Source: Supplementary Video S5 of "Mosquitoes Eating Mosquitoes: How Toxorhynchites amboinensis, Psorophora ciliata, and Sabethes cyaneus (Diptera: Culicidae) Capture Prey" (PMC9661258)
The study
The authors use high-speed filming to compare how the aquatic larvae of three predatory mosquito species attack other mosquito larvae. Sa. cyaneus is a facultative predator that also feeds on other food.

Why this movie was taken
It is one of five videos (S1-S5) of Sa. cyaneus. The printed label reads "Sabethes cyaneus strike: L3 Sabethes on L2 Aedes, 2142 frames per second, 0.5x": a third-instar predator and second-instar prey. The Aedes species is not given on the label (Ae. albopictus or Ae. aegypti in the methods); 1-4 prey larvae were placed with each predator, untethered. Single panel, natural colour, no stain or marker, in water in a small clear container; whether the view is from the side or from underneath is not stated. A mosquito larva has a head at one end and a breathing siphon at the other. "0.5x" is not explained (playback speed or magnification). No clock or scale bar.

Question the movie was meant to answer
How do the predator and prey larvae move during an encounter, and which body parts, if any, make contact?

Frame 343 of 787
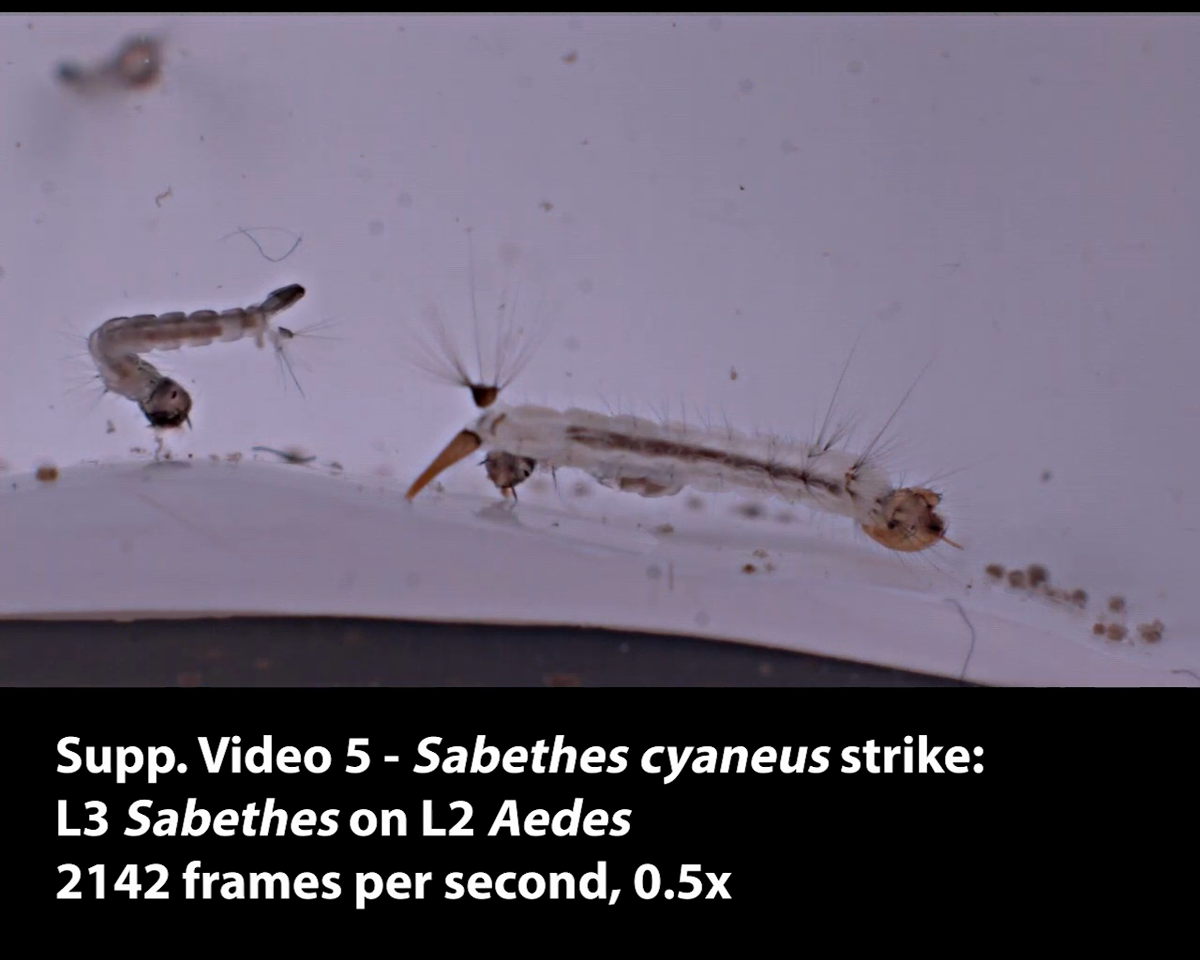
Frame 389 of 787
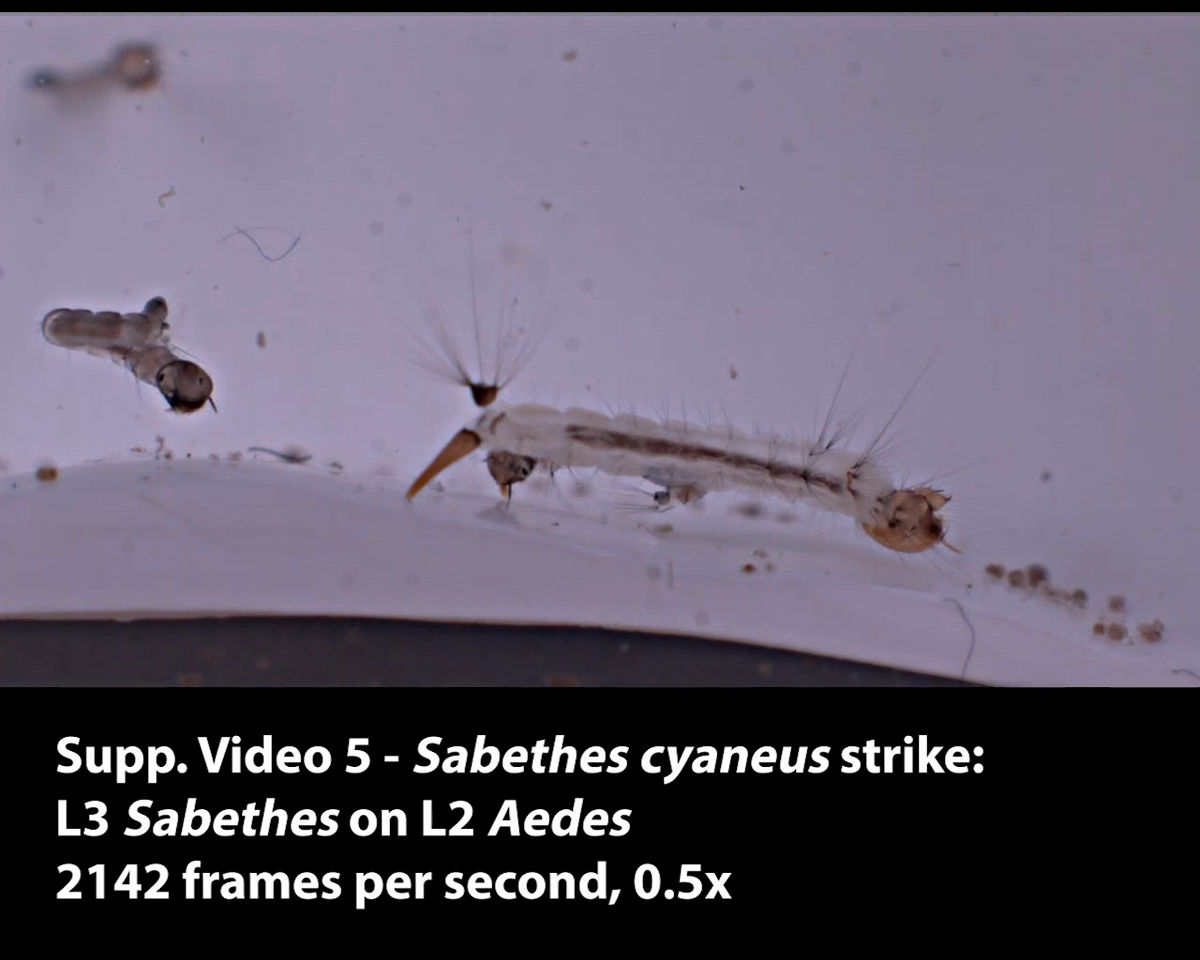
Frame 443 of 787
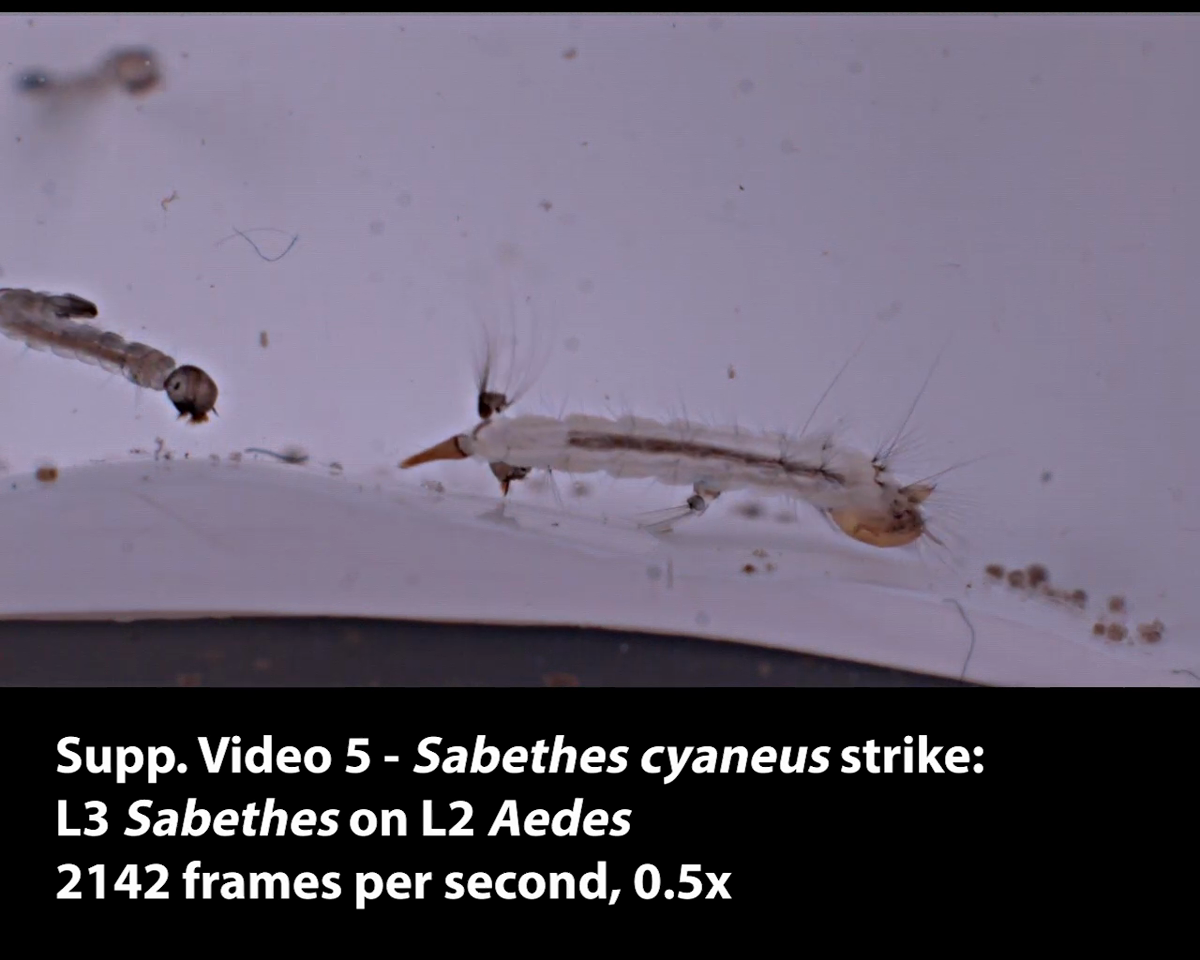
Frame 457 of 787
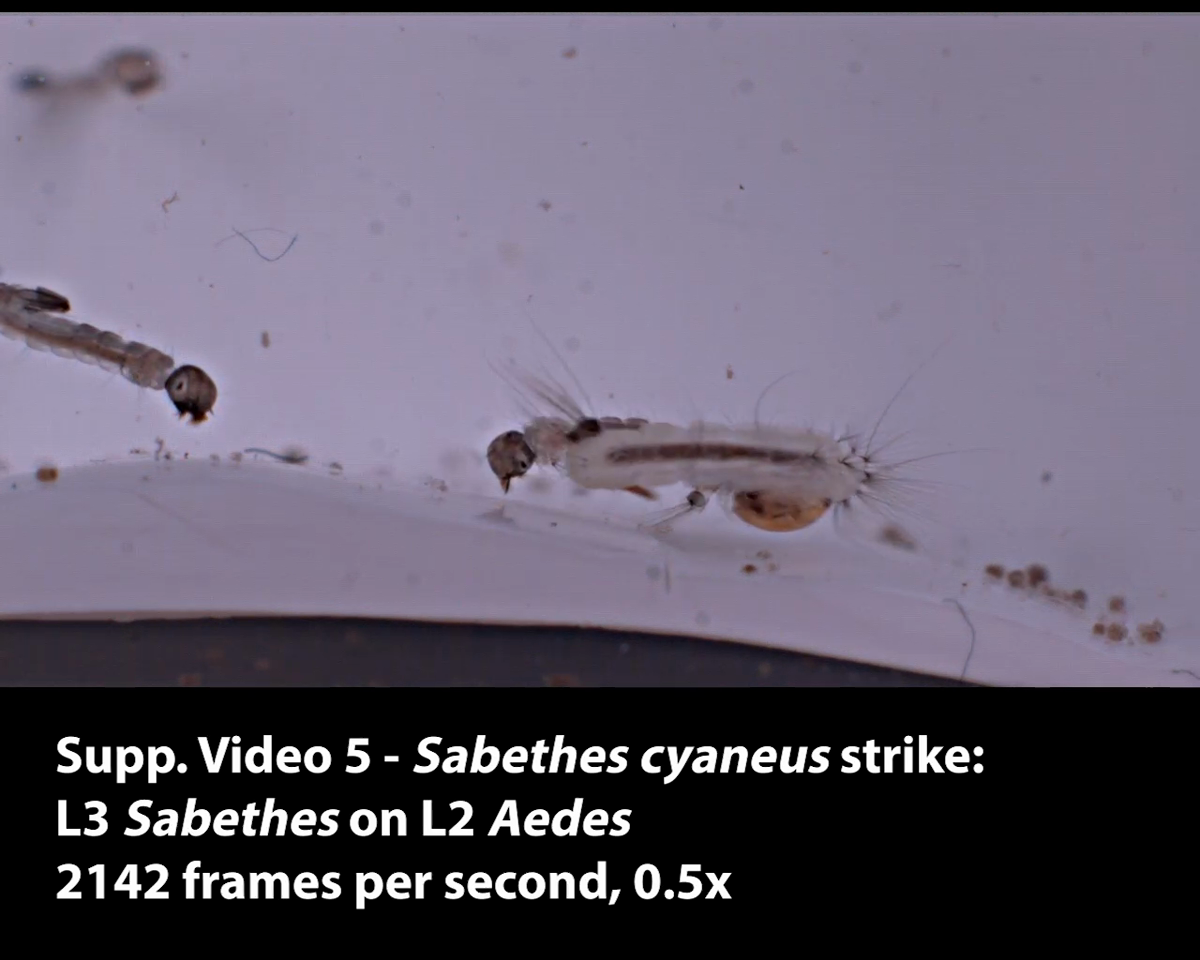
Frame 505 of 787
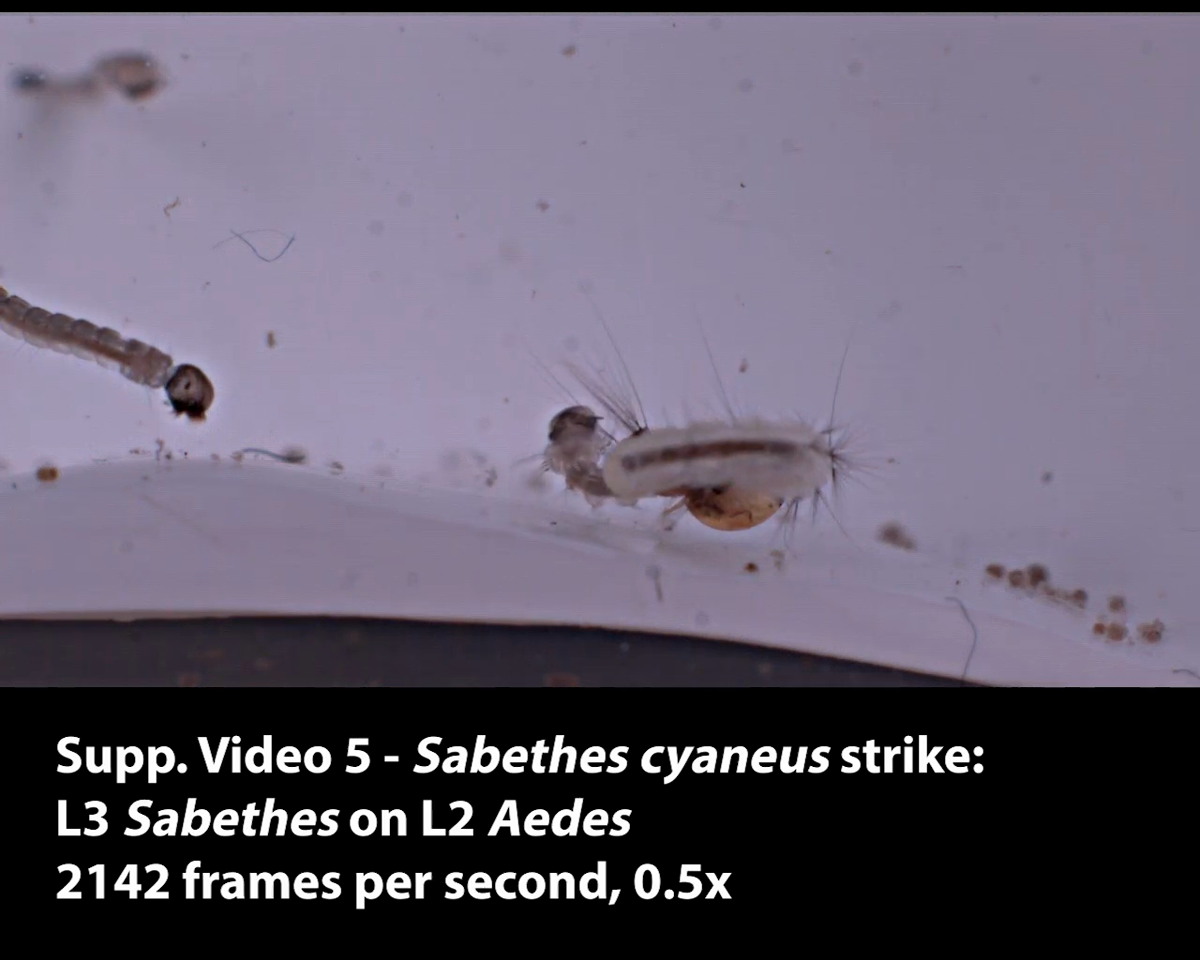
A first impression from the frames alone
The strike starts at the tail: the siphon moves before the head, then both ends fold together. Frames: the Sabethes is nearly still until about frame 411. Its siphon then swings up toward the trunk's line. The head turns and pulls back only some 11 ms later, if movie frames equal camera frames. By frame 457 the siphon is folded forward and the head is tucked under the thorax. Inference: a biting strike would be expected to lead with the head, so a leading tail suggests the siphon is an active part of capture. The motor program may recruit tail muscles first, unlike the head-to-tail waves seen in the first Aedes.

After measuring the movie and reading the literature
Siphon swings early, but the head prepares too
When this mosquito larva attacks, its tail-end breathing tube swings out about a hundredth of a second before the head jerks back, much as the authors already reported, but the mouthparts are already opening and the head already turning slowly by then, so the tail does not clearly start the strike.

First what could not be tested: muscle recruitment, the effect of siphon removal, and the order of parts in the predator's own swimming. Only visible movement in single views was measured, in five strikes.

In this movie a third-instar Sabethes cyaneus lies belly-up beside Aedes larvae and folds into a strike. The first reader saw the siphon swing before the head pulled back. That gross order is real here: the siphon tip is at baseline to frame 405 and clearly out by 411-417, whereas the whole head is retracted only from 435-439. The lead is 18-28 frames, 8-13 ms if the label's frame rate holds.

The larva is not still beforehand. The maxilla looks unchanged from frame 21 to about 341 and then opens steadily to 411. The antenna shifts 3.7 px by 381 while a static speck moves 0.2 px or less vertically. Against a strong head-first claim, equal-unit optical flow puts the onsets of whole head and siphon at 389 and 393, a tie within sampling, with the siphon faster from 401.

The other Sabethes movies (S1-S4, 4 of 4) end in the same fold, but none shows a clean siphon lead. In S2 the head turns while siphon angle stays flat; in S4 head flow rises before siphon flow and is overtaken about 16 frames later. In S1 prey crosses the foreshortened siphon, and in S3 the body drifts and the siphon moves faster than the head throughout, so these two are undecided.

The best explanation is a staged predatory scoop: mouthparts open, head turns and siphon aligns in close succession, then both ends arch together. The siphon's active role is supported by the source's description of hooking. A fixed tail-first motor program is not supported. The first Aedes does bend its head end first, but a different genus swimming is no control.

The paper already says that mouthparts open before a strike and that the response 'began with a slight siphon movement to an axial position', followed by a rapid ventrolateral arch in which the siphon hooks prey. Fig. 3 draws tilted siphon, turned head and open mouthparts together at 3 ms, Fig. 2 shows the sequence and Fig. 1 the open mouthparts. The Discussion presents siphon use as a first report. Searches found no other kinematic account.

What is left is a small qualification: a head-turn lead in 2 of 5 strikes. The finding itself is in the source paper.

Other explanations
(a) Tail-first motor program (first reader): for it, the 8-13 ms siphon lead over gross head motion in 1 of 5 strikes and the source's own wording; against it, head-first in S2 and S4 and open mouthparts in S5. About 10%; no muscle recording, so untested.
(b) Siphon pushed passively by the prey under the tail base: prey is close in S5 and S3, but in S2 and S4 the prey lies further forward along the trunk and the siphon still swings. About 5%; not excluded for the first few pixels in S5.
(c) Same order as ordinary swimming: untested, no predator swimming stroke was found in the frames viewed. The first Aedes bends its head end first, as the reader said, but that is prey of another genus and no control for this. About 5%, can coexist with the best explanation.
(d) Drift, codec or frame repeats: excluded for the large siphon swing and the antenna movement by the static speck and background; not excluded for sub-pixel onsets.

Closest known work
PMC9661258 (opened): same movie, same behaviour, siphon-first wording, active siphon role; it lacks separate onset times for siphon, head and mouthparts. Left as new: only those timings in this clip. Seen as search openings only, not opened: PMC3281131 (zebrafish larva fin-tail coordination), PMC10164139 and PMC11213640 (Toxorhynchites predation rates); none describes Sabethes strikes. No other kinematic account surfaced in checks.

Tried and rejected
Regional frame differences: blind to slow head turning. Trunk-referenced shift: trunk template slipped, though before slipping it showed S4 siphon shift rising from about 150, near the head's onset by NCC, which weakens the S4 lead I gave first. Maxilla-tip tracker: moved less than the visible opening. NCC is not equally sensitive for a plain cone and a textured head, so equal-unit flow was added; it removed the roughly 20 ms head lead I first claimed for S5. Automatic flow onsets in S1, S3 and S4 are dominated by passing prey, drift or an active baseline and are not used. Swimming comparison and muscle order: could not be run.

